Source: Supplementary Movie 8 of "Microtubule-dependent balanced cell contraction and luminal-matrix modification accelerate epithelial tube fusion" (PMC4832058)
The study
The authors film living Drosophila embryos as tracheal branches migrate and join through paired tip cells called fusion cells, and test the roles of the cytoskeleton, cell adhesion and secretion in this process.

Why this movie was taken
It is part of the basic description of microtubules in tip cells, with no perturbation. EB1-GFP, a marker of microtubule plus ends, is expressed in the trachea with btl-Gal4 and shown in grey. The field contains a fusion cell and a terminal cell; the branch is directed toward 10 o'clock. Left: original movie. Right: the same movie overlaid with tracks from particle image velocimetry (PIV), computed on maximal z-projections of 13 confocal planes; the overlay shows pale lines and magenta marks, whose colour code is not explained. There are 200 frames; the printed clock runs from 0 to 3 min 14.37 s, about 1 s per frame (the methods give 0.098 s, which does not match). The scale bar length is not stated for this movie.

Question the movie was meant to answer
How does the EB1-GFP signal behave in these cells: where is it, does it move, and if so in what direction and how fast?

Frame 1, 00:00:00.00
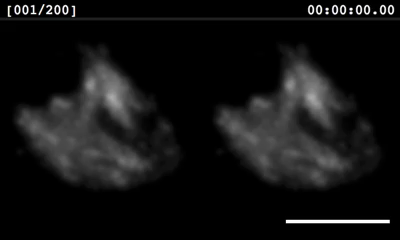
The tip of a tracheal branch is growing through the Drosophila embryo, led by a fusion cell that will seek a partner from the neighbouring branch, alongside a terminal cell of the kind that extends a fine, blind-ended tube. Both cells need microtubules to shape their protrusions and carry cargo. EB1 binds the newly added tubulin at growing plus ends and leaves as that lattice matures, so EB1-GFP should form comets that travel with polymerization; the protein itself is not carried along. In other work, tracheal epithelial cells nucleate microtubules at the apical membrane instead of at centrosomes, while terminal cells are reported to use centrosomes (PMC6162459) that grow bundles toward the cell's advancing edge (PMC7661041). Either arrangement could send many plus ends outward. The movie tests whether growth here has such a preferred direction, and how fast it runs.

EB1-GFP now fills the cells as a soluble haze, with short streaks and patches above it, several lying roughly along the branch axis. A tapered lobe beside the main cell mass holds two especially bright concentrations, perhaps where many plus ends crowd together or cytoplasm is thick, since depth is collapsed in projection. A dim pocket at its base may be a nucleus or a gap between cells. Which lobe belongs to which cell cannot be settled from EB1 alone, and one frame cannot show whether any streak is moving; no tracks are drawn yet.

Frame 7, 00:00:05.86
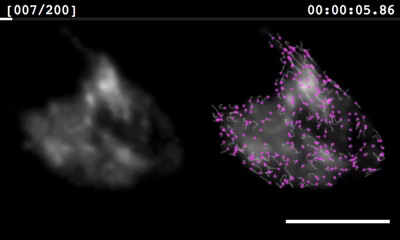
The tapered lobe is probing forward: within about six seconds it draws out a slender process toward 10 o'clock, the branch's own direction, visible by about 3 s and longer in each following frame. Speed and thinness suggest a filopodium, probably built on actin. EB1-GFP inside it is beaded, and the beads move outward as the process lengthens, at about 0.3 µm/s if the scale bar is 10 µm. In a companion movie with a membrane marker, EB1 comets enter filopodia of such tip cells, so these beads are probably plus ends growing into the process, although soluble protein in its thicker parts could also look beaded.

Behind it, the brightest EB1 concentration in the lobe shifts toward the tip by about an eighth of the bar in 6 s, or 0.2 µm/s, while the smaller one beside it ends up nearer the base. The first could reflect a group of plus ends growing outward, but the lobe reshaping or carrying cytoplasm forward would look similar. PIV paths there lie mostly along the lobe's axis, whereas those in the main cell mass are shorter and bent in many directions. The tracks start from a regular grid, so their number does not count microtubules, and alignment alone does not establish polarity.

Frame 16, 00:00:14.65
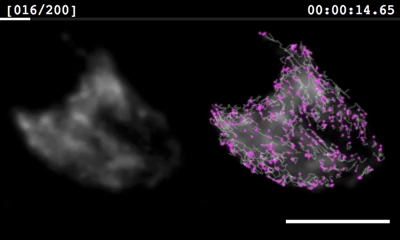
The main cell mass now builds a second outward point, on the side also facing the branch's direction. EB1-GFP gathers along that edge by about 10 s and sharpens into a bright, tapering corner by 12–15 s, as the edge advances slightly. More plus ends probably reach this corner as it forms, although cytoplasm drawn into a narrow protrusion would also brighten it. PIV paths there are now aligned toward the point, and others run parallel beside the dim pocket, so order is no longer confined to the lobe.

In the lobe, the bright concentration holds until about 12 s, then spreads and dims. Because the corner brightens meanwhile, general bleaching cannot explain this; comets dispersing, or the lobe changing shape, could. In the slender process the leading bead fades at 9–12 s, but the one behind it keeps moving outward by about a sixth of the scale bar from 6 to 15 s, or 0.2 µm/s if the bar is 10 µm. A bead that advances within a process already drawn out fits a growing microtubule plus end better than soluble protein filling a filopodium.

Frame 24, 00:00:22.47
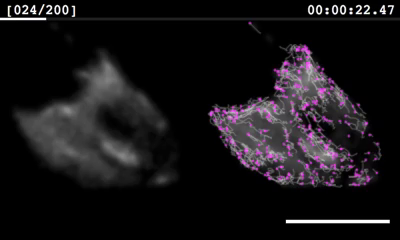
EB1-GFP enrichment at the outer corner fades while deeper regions of the cells brighten. The corner that was sharp at about 15 s loses its contrast, while an elongated band strengthens along the rear border of the dim pocket, clearest at 21–22 s. PIV paths run parallel to this band, so microtubules may be growing along the pocket's border. However, the pocket sharpens and a separate patch appears at the back within the same couple of seconds, so the cells shifting in depth could explain much of this. No signal travels from corner to band. On the contrary, a spot along the cell's front edge moves toward the corner from 19 s, at roughly 0.3 µm/s if the scale bar is 10 µm. The pocket's signal falls to a few percent of the cytoplasm's, lower than haze above and below a nucleus should leave in a projection, so a gap fits better.

The lobe stays pointed and puts out a small side prong at 21–22 s. In the slender process the same EB1 bead continues outward to its far end by 21 s, having covered over a third of the bar since 4 s at a steady 0.2 µm/s, and a second bead follows it. Successive plus ends are probably growing along this filopodium.

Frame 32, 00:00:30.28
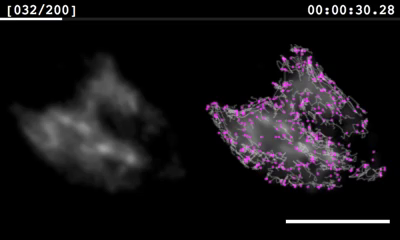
Microtubule growth in the main cell mass now appears organized along the branch axis. From about 25 s, EB1-GFP appears ahead of the band bordering the pocket, and by 29–30 s several elongated streaks lie between it and the outer corner, most pointing roughly toward 10 o'clock, while the band itself resolves into separate bright spots. Some signal brightens in place, but from about 28 s one spot on the band and one on the streak ahead of it begin to slip toward the branch's front together, as plus ends growing outward would. PIV paths are sparse over the newer streaks and add little there.

The lobe's side prong is a short-lived protrusion that carries a bead of EB1-GFP outward: between 23 and 29 s the bead covers about a fifth of the scale bar, or 0.3 µm/s if the bar is 10 µm, with near-parallel paths ending in marks at its far end, then fades by 30 s. A trailing bead in the longer process also keeps moving outward and dims. Plus ends that reach the end of a filopodium and stop would lose EB1 in this way; movement out of the imaged depth is the alternative. Meanwhile the lobe's tip dims as its rear flank brightens, and the outer corner draws out a faint point.

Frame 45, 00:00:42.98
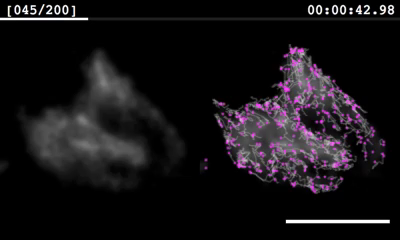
The main cell mass sends two EB1-GFP concentrations forward side by side, the clearest outward plus-end growth so far. From 30 to 37 s the spot on the band beside the pocket and the one on the streak ahead of it each shift steadily toward the branch's front by about a quarter of the scale bar, or 0.3–0.4 µm/s if the bar is 10 µm. Matching speeds on two separate routes are hard to explain by focus, though each spot may hold several comets. By 43 s the streaks have lost contrast and the outer corner is blunt and dim, leaving a faint point.

In the lobe, EB1-GFP brightens at the neck at 34–37 s, including a compact spot on its front flank, then in mid-lobe by 41 s, and by 43 s forms a narrow streak reaching toward the tip. This order fits plus ends growing from the cell body into the protrusion, perhaps as a bundle. The brightness steps sideways at 39–41 s, however, so separate groups probably follow one another.

A thin arc of EB1-GFP becomes continuous from the lobe's flank around the pocket's far side, with PIV paths running along it. Cytoplasm squeezed around a nucleus would look like this, but so would a neighbouring cell's edge bordering a gap.

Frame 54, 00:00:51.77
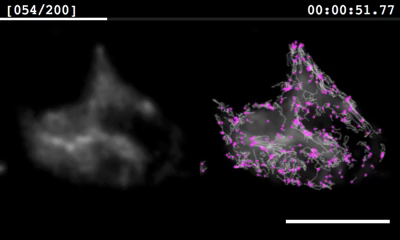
Outward microtubule growth in the main cell mass now repeats along a longer line. A short EB1-GFP streak between pocket and outer edge lengthens toward that edge from about 45 s, and by 51–52 s it is a sharp, kinked line crossing much of the cell. Parallel PIV paths lie on it, with marks at their outer ends advancing roughly in the branch's direction. They cover about a fifth of the scale bar in 9 s; if the bar is 10 µm, that is about 0.2 µm/s, plausible for EB1. Several plus ends probably follow a shared bundle, though a structure rising into focus could add to the brightening.

The lobe narrows into a finer spike while its mid-lobe streak disperses, so that enrichment was transient. At its rear flank a compact EB1 spot brightens from about 49 s, shifting only slightly toward the lobe, as the arc beyond it fades into pieces. Cytoplasm gathering from a retracting edge fits this better than a fast comet, but loss of focus is possible.

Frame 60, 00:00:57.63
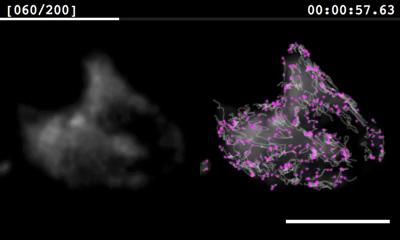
Plus-end growth in the main cell mass carries on toward the outer edge along two routes. The kinked EB1-GFP streak shortens from behind from about 54 s, but its bright front part keeps advancing, by about a fifth of the scale bar from 52 to 58 s, or 0.4 µm/s if the bar is 10 µm, and broadens just behind the outer edge. Meanwhile a compact spot near the lobe's base shifts toward the branch's front by roughly an eighth of the bar from 54 to 58 s, about 0.3 µm/s, with grouped PIV paths nearby. Plus ends growing outward, whose EB1 leaves the older lattice behind them, explain both a moving front and a fading rear, although the spot may be re-forming from different comets.

The lobe loses its fine spike by 58 s, becoming shorter, blunter and broader as EB1-GFP fills its front side. Cytoplasm drawn back from a retracting protrusion would do this, as would the tip leaving focus. PIV marks remain beyond the visible tip, so their crowding there is weaker evidence for outward growth than I suggested. The rear-flank spot fades nearly in place, arguing against a travelling comet.

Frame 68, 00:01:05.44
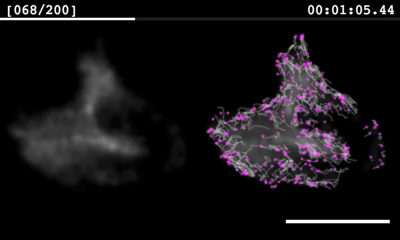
EB1-GFP accumulates in two waves in the main cell mass, one arriving at the front and one starting at the rear. The wave that left mid-cell at about 45 s reaches the outer edge: from 58 to 62 s its brightest part covers almost a fifth of the scale bar, 0.4–0.5 µm/s if the bar is 10 µm, as a new point pushes out beside the old corner, and it then disperses. Plus ends that stop at the edge would lose their EB1 there; cytoplasm entering the advancing edge may add to the brightening. The spot near the lobe's base fades without a followable continuation.

At the rear, the patch bordering the pocket sharpens into a streak by 61 s, and its forward end reaches well into the cell by 65 s while its brightest part barely shifts. This suggests plus ends leaving a persistent microtubule-rich region toward the branch's front. However, a second line appears along the pocket's front border toward the lobe within about 2 s, so a change in focus or cell shape probably contributes. Few PIV paths cover the forward streak. The lobe briefly regrows a thin tip process.

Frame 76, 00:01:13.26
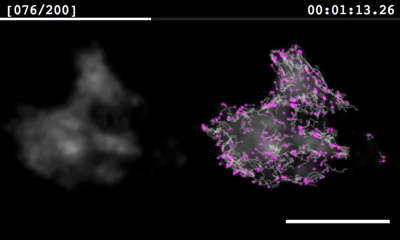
Plus-end growth at the rear now sends out a discrete EB1-GFP concentration. In the last note the brightest part of the rear streak barely shifted; by 68 s the maximum sits well forward in the cell, and the streak then separates into a compact spot and a patch left beside the pocket. From 68 to 73 s the spot keeps moving toward the cell's front by about a seventh of the scale bar, or 0.3 µm/s if the bar is 10 µm, similar to earlier estimates. PIV paths and marks gather around it. This fits a cluster of plus ends leaving a microtubule-rich region. The spot is broad, however, and the first jump, by 68 s, was about three times faster, so that step was probably brightness passing between different groups.

A short streak toward the front edge appears at 68–69 s and disperses. The line along the pocket's front border fades by 69 s, and the lobe loses its tip process, so both were transient, or left focus.

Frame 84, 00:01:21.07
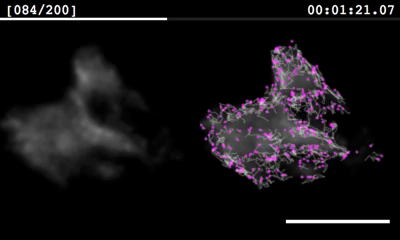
The EB1-GFP concentration that left the rear carries on toward the branch's front while it disperses. From 73 to 80 s its maximum lengthens into a streak, loses over a third of its brightness and moves forward by about a third of the scale bar, or 0.5 µm/s if the bar is 10 µm. A cluster of plus ends spreading out as each grows at its own rate would fit. Meanwhile a separate patch near the front edge becomes the brightest by 76 s. It lies about a third of the bar from the first while both are visible, so it is a second group and not the first one arriving. This patch stays nearly in place and fades by 80 s, while the outer corner pushes forward again.

The line along the pocket's front border returns by 76 s and thickens into a band joining the lobe's neck to the rear extension, with PIV paths parallel to its rear part. Its return at the same site suggests a lasting microtubule route that I earlier called transient, although the pocket sharpens at the same time, so cytoplasm squeezed beside it or a focus shift remains possible. In the lobe, EB1-GFP shifts to the front flank near the neck, without a followable comet.

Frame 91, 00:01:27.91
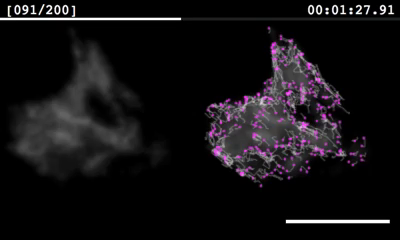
Plus-end growth in the main cell mass becomes visibly structured again, with streaks running from the pocket toward the branch's front. The EB1-GFP haze there is fairly even until 84 s. By 86 s a compact mid-cell spot stands out, and above it an elongated streak joins the band beside the pocket to the front part of the cell. PIV paths appear around both where few lay before. The spot shifts slightly forward as it spreads, which fits a group of outward-growing plus ends, but its marks barely advance, so I would not take a speed from it. Meanwhile the outer corner draws back and dims.

From about 83 s the lobe puts out a thin process on its front side, advancing roughly an eighth of the scale bar in 4–5 s, while its main body narrows to a separate point. No comet is resolved inside, so this is probably another filopodium. The pocket stretches from round to slit-like, weakening my reading of a nucleus, although a deformed nucleus or changed focus remains possible.

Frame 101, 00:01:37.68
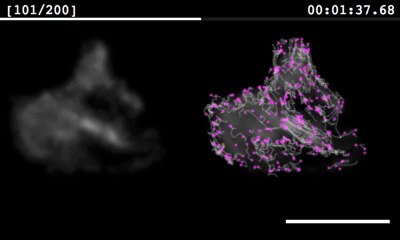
Plus-end growth now concentrates along the rear route beside the pocket, giving the clearest bundle-like EB1-GFP structure so far. A spot on the band stands out by 93 s, lengthens into a streak by 96 s, and by 98 s is a sharp, bright line. Its front end advances toward 10 o'clock by about a fifth of the scale bar in 5 s, or 0.4 µm/s if the bar is 10 µm. Many parallel PIV paths lie on it, with marks crowded at their front ends, which favours outward growth along a shared microtubule bundle. The rear part brightens too, however, and dark spaces border both sides by 98 s, so squeezed cytoplasm or a focus change may contribute.

Farther forward, the mid-cell streaks fade into an even haze, so the enrichment is local. The lobe's thin process shrinks to a faint bead and disappears, while a small prong at the main cell's edge appears at 93–96 s and is gone by 98 s: both behave like short-lived protrusions.

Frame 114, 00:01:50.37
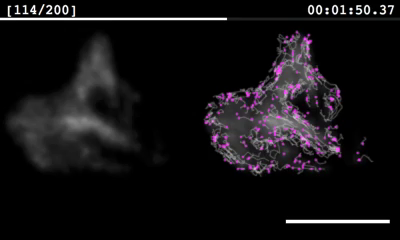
Plus-end growth keeps using the rear route beside the pocket and now feeds it in two waves, supporting a lasting microtubule bundle. As the bright line dims, EB1-GFP builds into a mid-cell patch ahead of it by 102-104 s, and marks at the forward ends of the PIV paths advance by about a fifth of the scale bar in 6 s, or 0.3 µm/s if the bar is 10 µm. The patch disperses by 106 s while the line re-brightens, and its maximum moves forward again by 110 s. This second shift is roughly twice as fast, so brightness may be passing between separate groups. Marks now also crowd at the route's rear end, which weakens my claim of uniformly outward growth.

From 106 to 108 s a thin EB1-GFP strand sharpens along the lobe's rear flank beside the pocket, then broadens. Meanwhile the patch beyond the pocket fades, and the lobe regains a pointed, longer tip by 110 s. Cytoplasm drawn into the lobe could contribute, as could a focus change.

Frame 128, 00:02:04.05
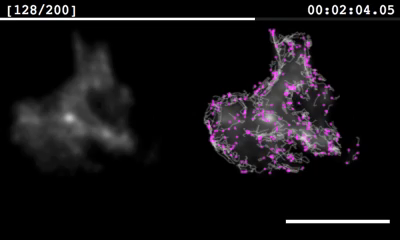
EB1-GFP now accumulates at a persistent mid-cell site instead of streaming on toward the front. The signal at the forward end of the rear route condenses by 112–115 s, lengthens slightly forward by 117 s and dims by 122 s; a compact, sharper spot then stands almost where the patch began to build. Its maximum moves less than a tenth of the scale bar, too little for one travelling comet. Plus ends probably keep arriving or starting where the route, lobe neck and main cell meet, though a focus change could sharpen the spot. PIV marks collect at the forward ends of parallel paths just behind it, so outward growth remains likely.

As the rear route dims, its far end brightens, and a separate patch gathers near the front edge at 122–124 s, with no followable transfer between them.

The lobe blunts, then from about 122 s extends a straight, thin process from its front flank. Marks bunch at the far end of a matching path, supporting outward extension, probably of a filopodium, but no comet is resolved inside.

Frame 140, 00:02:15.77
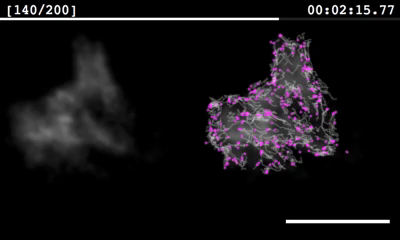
The mid-cell site now passes plus-end growth on toward the branch's front. The compact EB1-GFP spot fades by 126 s, and by 128 s a broader patch forms just beside its place, at the forward end of the rear route. From 128 to 134 s its brightest part moves frontward by about a fifth of the scale bar, or 0.3 µm/s if the bar is 10 µm, close to earlier estimates. A second spot appears near the original site by 134 s, and both spread by 136 s. Successive groups of plus ends leaving a persistent site would fit, although the patch broadens and splits, so I cannot follow one comet. Long PIV paths run between route and site, some with marks at their forward ends, but others wander.

The rear route thins and dims as its signal shifts forward; the jump from route to patch, by 128 s, is too fast for one group. The pocket narrows and blurs, so a focus change may contribute.

The lobe's thin process stops advancing, fades to a bead and disappears by 136 s, again like a transient filopodium, while the lobe briefly sharpens, then turns blunt.

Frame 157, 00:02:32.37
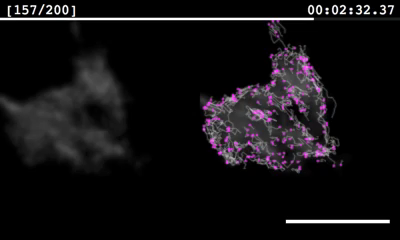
The main cell mass shifts its EB1-GFP enrichment from the mid-cell site to the outer corner, which then extends. After the earlier spots fade into haze by 139–142 s, a compact bright spot forms by 145 s near the lobe's base and moves toward the branch's front by about a seventh of the scale bar from 143 to 148 s, or 0.3 µm/s if the bar is 10 µm, as it broadens and dims. This again fits plus ends leaving a persistent site. By 149 s the corner, about a third of the bar ahead, is brightest. It had already begun to brighten while the spot was still visible, so a separate group probably reached it. By 152 s the corner is a tapered process reaching the image border; plus ends may enter as it forms, but cytoplasm filling it would look similar, and PIV paths miss its outermost part.

The lobe's tip carries a small EB1 bead outward at about 0.2 µm/s from 147 s while its body draws back and blunts, fitting a filopodium, with a plus end inside it, extending from a retracting lobe. Marks lie at both ends of the mid-cell paths, leaving polarity there unresolved.

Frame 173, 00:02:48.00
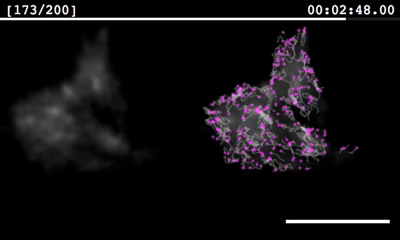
Plus-end growth returns to the mid-cell site as the outer corner gives up its process. EB1-GFP condenses there from about 160 s into a bright spot, crossed by short streaks at 163–165 s, and its maximum stays nearly in place while the corner thins and draws back to a blunt edge. By 168 s the signal has broadened into the front of the cell. Local plus-end growth from a persistent site fits better than one comet passing through. Dense parallel PIV paths lie on the site, but their marks gather at the rear end around 155 s and the front end by 168 s, so growth there may run both ways.

The pocket's far rim, intact at 160 s, is missing by 163 s and only faintly visible at 168 s. This favours a gap behind a thin cell edge over a nucleus, although the rim may have left focus. Separate EB1 concentrations at the lobe's neck and along the pocket's rear border sharpen by 168 s.

The lobe loses its detached bead, extends a spike by 157–160 s, blunts, then becomes pointed again.

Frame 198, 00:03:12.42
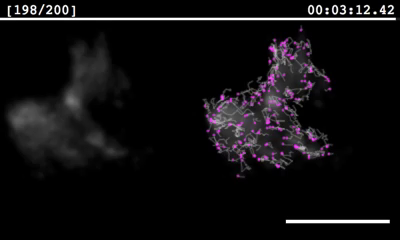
Plus-end growth runs twice more from the rear and mid-cell toward the outer corner. EB1-GFP sharpens beside the pocket by 172 s and slides forward, while a mid-cell concentration moves ahead of it to the front edge by 180 s, covering over a quarter of the scale bar from 170 s (0.3 µm/s if the bar is 10 µm); a streak links the two at 176–179 s. A second compact spot stands at the mid-cell site from 181 s, keeps its place until about 187 s, then reaches the corner by 192 s, a faster step that may involve separate groups. This repetition supports a lasting outward route, but bent PIV paths at mid-cell leave mixed polarity possible.

The pocket's far rim, restored as a thin edge at 180 s, disappears by 188 s and leaves an open notch, further favouring a gap over a nucleus, unless the rim left focus.

The lobe shortens into a blunt, two-pronged end. An EB1-GFP spot moves up its front flank toward the tip from 183 to 188 s, at about 0.2 µm/s, as outward plus ends would; signal then builds at the neck almost in place, where local growth or thicker cytoplasm fits better than a travelling comet.

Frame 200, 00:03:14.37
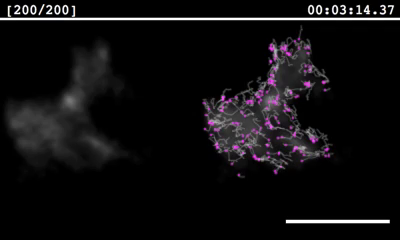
The outer corner loses its plus-end enrichment within two seconds: the EB1-GFP peak there disperses into mottled haze, while the spot at the lobe's neck stays bright and nearly in place. Bleaching would dim both, so the corner's plus ends probably stopped growing, which releases EB1, or left focus. The steady neck spot again suggests local growth or thick cytoplasm, not a travelling comet. Beside the pocket, a compact spot becomes a streak along the rear route, as in earlier cycles, but two seconds are too short to give its direction. The lobe's rear prong shortens, leaving EB1-GFP concentrated at its end, as a retracting protrusion might.

Over the whole movie, EB1-GFP brightens repeatedly along a few routes and sites. Bright features that can be followed for 6 s or more run outward about six times as often as inward, at about 0.3 µm/s along the main routes if the bar is 10 µm. Outward microtubule growth therefore dominates, in the cell bodies and in the thin processes, but a minority of paths run rearward, so some mixed polarity remains possible.

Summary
A tracheal tip, with a fusion cell and a terminal cell, extends protrusions while microtubules grow inside it. EB1-GFP binds growing plus ends and leaves as the lattice matures, so brightness reports local polymerization on top of a soluble haze. Signal was never steady. It brightened for seconds at a few recurring places: a rear route beside the dim pocket (21–38 s, 61–65 s; sharpest at 98 s), a mid-cell site where the lobe's neck meets the main mass (112–124, 145, 160–168, 181–187 s) and the outer corner (10–15, 62, 149–152, 180, 192 s). These are largely linked by forward travel: waves left the rear or mid-cell and moved to the front, so groups of plus ends probably follow lasting bundles, although focus and cell-shape changes contributed. Meanwhile the lobe put out thin processes that lasted from seconds to about half a minute, probably filopodia (3–30 s, 83–97 s, 122–135 s, 146–158 s), several carrying EB1 beads outward. The pocket's far rim came and went, and was gone at the end, leaving an open notch. Total signal fell by about half, through bleaching and loss of the thin rear rim.

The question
EB1-GFP lies throughout both cells as haze, with streaks and spots in the main mass, along the pocket's border, in the lobe and as beads in thin processes. It moves, and mainly outward, toward the branch's front. The clearest runs are two parallel spots at 28–38 s, a streak crossing to the edge at 45–62 s, a group leaving the rear at 68–80 s, the rear route at 92–104 s, and later runs at 128–134 and 170–180 s. Speed is about 0.3 µm/s in the cell body (most runs 0.2–0.5) and 0.2–0.3 µm/s for beads in thin processes, if the bar is 10 µm and the printed clock is right; tip cells and filopodial comets in the companion movie, which has a stated 10 µm bar, are similar in size and speed. Features followed for 6 s or more ran outward about six times as often as inward, and longer PIV paths more than twice as often. The tip's own advance over the movie, about a fifth of the bar, is far too slow to explain this. Faster jumps (66–69, 105–110 s, 147–149 s) are probably separate groups. Single comets inside the crowded cell body are not resolved, a minority of paths run rearward, and cell identity cannot be assigned.

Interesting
1. The mid-cell site brightens repeatedly, sometimes almost in place (112–124, 160–168, 181–187 s), and sends signal forward. It could be a microtubule-organizing site, such as the centrosomes used by terminal cells (PMC6162459), or a junction of bundles; moderately likely, as thick cytoplasm could look similar. Imaging EB1 with γ-tubulin and an apical membrane marker, then following regrowth after cold depolymerization, would test this.

2. Plus ends appear to enter thin processes: beads run outward along the first one one after another (4–21 and 15–28 s), in the side prong (23–29 s) and in the late tip process (147–153 s). The companion movie shows EB1 comets inside membrane-marked filopodia. Whether they extend or steady the filopodium, or merely follow actin into it, is open. Co-imaging EB1, actin and membrane, with local microtubule disruption, would separate these.

3. The dim pocket opens into a notch as its far rim disappears (163 s), comes back by 180 s and goes again by 188 s. For much of the movie its signal is close to background even in projection, whereas nuclei in the companion movie keep about a quarter of the cytoplasmic signal. A gap crossed by a thin cell extension seems more likely than a nucleus, though the two movies were not imaged alike. Membrane and nuclear markers in full z-stacks would decide.

